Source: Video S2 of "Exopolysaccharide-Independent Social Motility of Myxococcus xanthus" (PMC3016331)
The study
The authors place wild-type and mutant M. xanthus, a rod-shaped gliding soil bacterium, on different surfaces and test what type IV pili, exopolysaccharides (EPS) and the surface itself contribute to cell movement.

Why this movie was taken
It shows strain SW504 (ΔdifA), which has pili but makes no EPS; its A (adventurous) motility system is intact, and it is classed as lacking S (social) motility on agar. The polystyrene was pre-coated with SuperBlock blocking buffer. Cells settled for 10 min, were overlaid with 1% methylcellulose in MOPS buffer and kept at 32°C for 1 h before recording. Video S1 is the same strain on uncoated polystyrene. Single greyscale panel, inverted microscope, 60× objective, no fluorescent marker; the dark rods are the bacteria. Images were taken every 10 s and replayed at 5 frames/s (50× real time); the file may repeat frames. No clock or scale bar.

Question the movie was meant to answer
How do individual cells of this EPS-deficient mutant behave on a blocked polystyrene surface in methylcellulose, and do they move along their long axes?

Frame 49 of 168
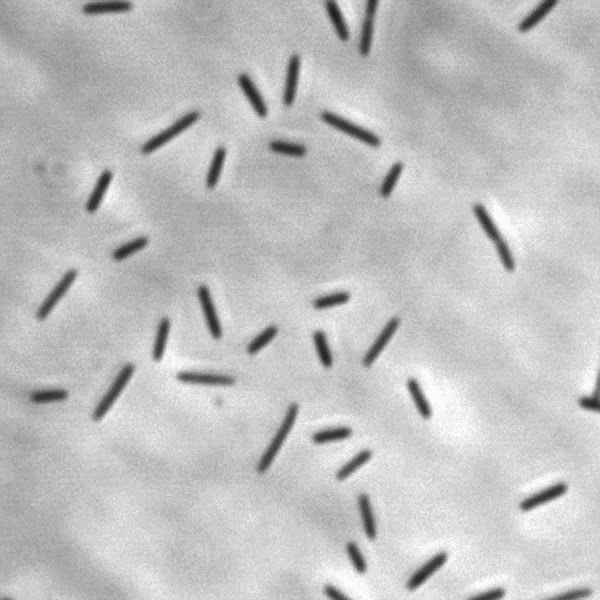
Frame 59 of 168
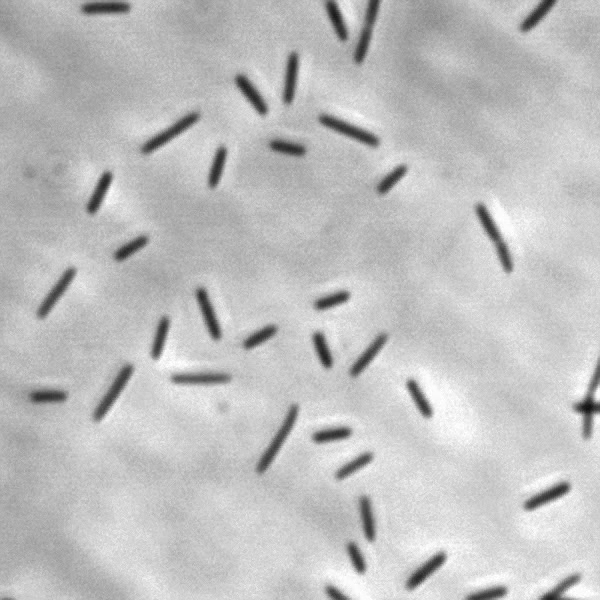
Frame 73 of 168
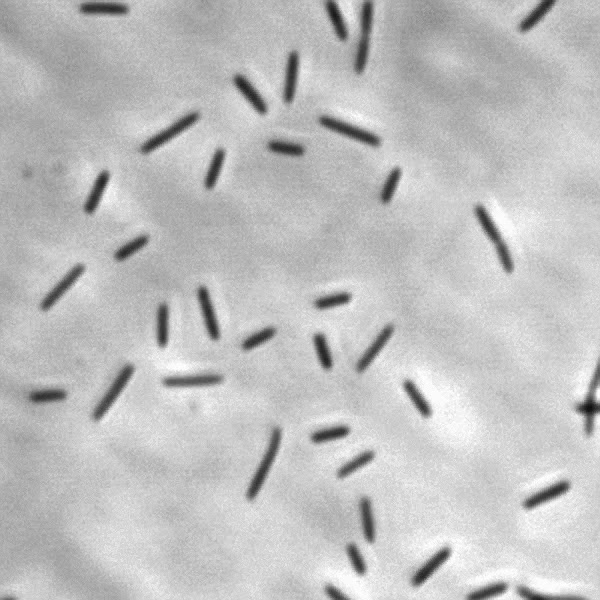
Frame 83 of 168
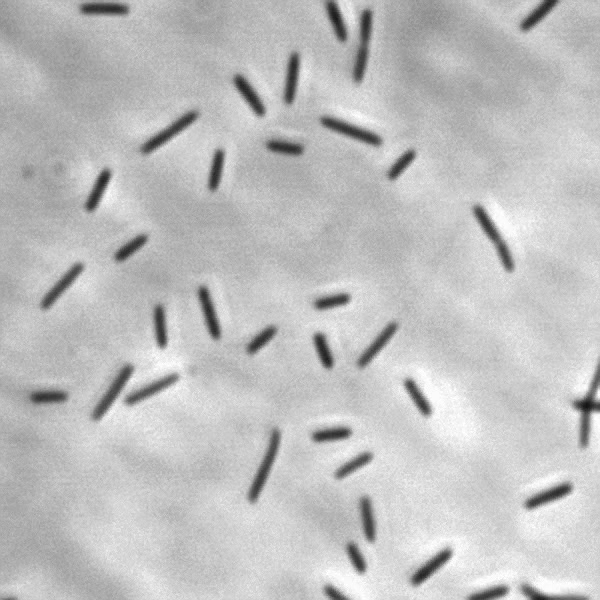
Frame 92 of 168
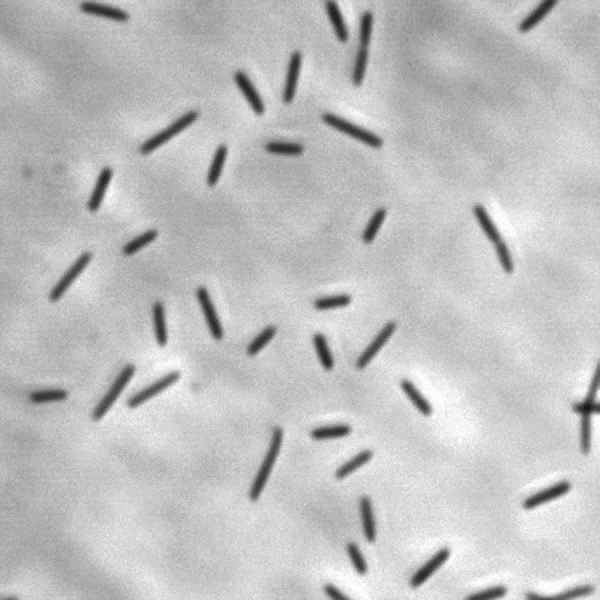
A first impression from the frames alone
An EPS-less rod carries a crossed cell broadside, forward and back, through a contact that both slips and pivots. From frame 56 the longer rod lies across another rod. The crossing is preserved while the pair advances at 97, 116 and 145 and retreats at 121. The crossed rod moves sideways, which its own polar motor cannot easily explain, and the nearest separate rod hardly shifts. The crossed rod held its place for about 90 s after the first overlap, so its bond to the surface must have failed, or its bond to the mover formed, before 97. The longer rod is often bent near the crossing and straightens in some steps (145, 150), as expected if the passenger loads its mid-body. EPS is usually credited with cell-cell cohesion, so a load-bearing contact without it is unexplained. Pili, another adhesin or simple drag in methylcellulose are all guesses.

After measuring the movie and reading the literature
Crossed bacteria move together, locking and slipping by turns
In one pair of Myxococcus cells that make no sticky sugar coat, a rod crossed by a longer rod shifted sideways nearly in step with it for a minute, but in its biggest jump it moved further than the cell supposed to be carrying it.

What this cannot settle comes first. It is one pair, one rod is cut by the image edge, and there are no focal sections and no pilus-less crossing. A positive control for the sideways-step tracker gave no output.

The movie shows a pilus-bearing Myxococcus mutant without exopolysaccharide on a surface blocked to reduce pilus binding. Most cells wobble in place; a few jump lengthwise. At the right edge a long rod slides across a second rod, and later the two shift as a cross.

The shared motion is real. Of 36 distinct images, the second rod was nearly still before contact and for 90 s after, while the long rod slid about 18 px past it. It then jumped 35 px broadside. From frames 120 to 149 the pair moved back and forth, same sign in 6 of 6 steps, by up to 27 px, with the crossing at 42-45 px from the mover's tip throughout. Among 995 steps of other cells the largest sideways step was 9 px. Drift and flow are excluded, since neighbours barely moved.

Several measurements go against a carrier with a passive load. In the biggest jump the passenger went about twice as far as the mover. At 105->110 it moved while the mover's tip did not, and at 149->153 they moved oppositely. The overall correlation (0.88) falls to 0.54 without its two largest steps and to 0.26 without three. The mover was bent while the passenger stood still, and bend did not significantly predict steps. The passenger's own pili, at a pole out of view, may do some of the work.

The source paper reports none of this in its text. Figs 1, 2, 4, 6 and 7 show no such pair. Fig 3A and Video S3 show a crossed cell of the same strain turned and then released. A clear sustained broadside carry appears in 0 of 5 other movies opened. The nearest study found that cells of this strain often move sideways with little loss of speed, on an unblocked surface, so sideways motion alone is not new. Other bonds than exopolysaccharide exist: pili, and outer-membrane contacts.

My judgement: in this pair, a grip-and-slip contact moved by pili of one or both cells, about 55%; self-movement of the passenger, about 25%. Contact, force and bond are inferred. Crossings of cells lacking DifA and PilA, fully in view and focus-sectioned, would decide it.

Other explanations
(1) The passenger moves by its own pili, sometimes taking the mover with it: about 25%. For: it outran the mover (96->101) and moved without it (105->110); a paper on this strain reports frequent sideways motion with little loss of speed, on unblocked polystyrene. Against: no lone cell here made such a step in 995 (sideways detection not validated); the jump was near-pure translation; it was still before contact. Cannot be excluded with its right pole off view.
(2) The mover's gliding machinery shifts the passenger along its surface: about 5%. For: A motility is intact and the contact point moves about 16 px along the mover in one step. Against: isolated jumps, both directions; the paper's pilus-less, A-positive strain hardly moves in this medium. No A-minus crossing tested.
(3) Independent motions overlapping in projection: about 7%. For: correlation is not significant without the two or three largest steps. Against: fixed contact point in 6 of 6 steps of the lock, with sign changes.
(4) Passive pushing or viscous entrainment by methylcellulose with no bond: about 6% alone. Against: nearly 1:1 both ways in the lock, yet the mover advanced about 18 px past a still passenger (82->91).
(5) Drift, flow or focus: about 2%. Against: a check drift and neighbours; mover length constant.

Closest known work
Nearest: PMC4731782 (Hu 2016, passages opened). Same strain SW504, 1% methylcellulose, uncoated polystyrene: EPS-minus cells often move sideways and lose under 18% of speed doing so. Same: sideways motion of this mutant. Differs: single-cell statistics, unblocked surface, no crossed pair in the passages read. What is left as new: joint two-way motion of one crossed pair with a contact point that holds, slips and holds.
PMC3016331 (source, opened): Fig 3A, a crossing that turns and releases.
PMC4014417 (passages opened): collisions between isolated gliding M. xanthus deflect and bend the struck cell, resisted by its surface adhesion; no carriage in the passages read.
PMC3721248 (passages opened): outer-membrane connections between touching cells, tubes present in a pilA mutant; a possible EPS-independent bond, not transport.
PMC6626042 (search listing only): TraA clusters between touching cells.
PMC10434198 (abstract only): Capnocytophaga gingivalis carries non-motile microbes as cargo, with a different motor.

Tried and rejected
Drift and repeated frames: not the cause. Swing about a hidden anchor: rejected for 96->101, left tip and edge section move 34.9 and 33.7 px. Tilt of the mover as the cause of apparent slip: rejected, length 92-97 px. Bend as predictor of joint steps: not significant, and bend was present while the passenger was still. Correlation as proof of coupling: weakened, not significant without the two largest steps. Synthetic sideways-shift control and tracking of S1: attempted, no output returned, so not available. No calibration for this movie; distances stay in pixels.

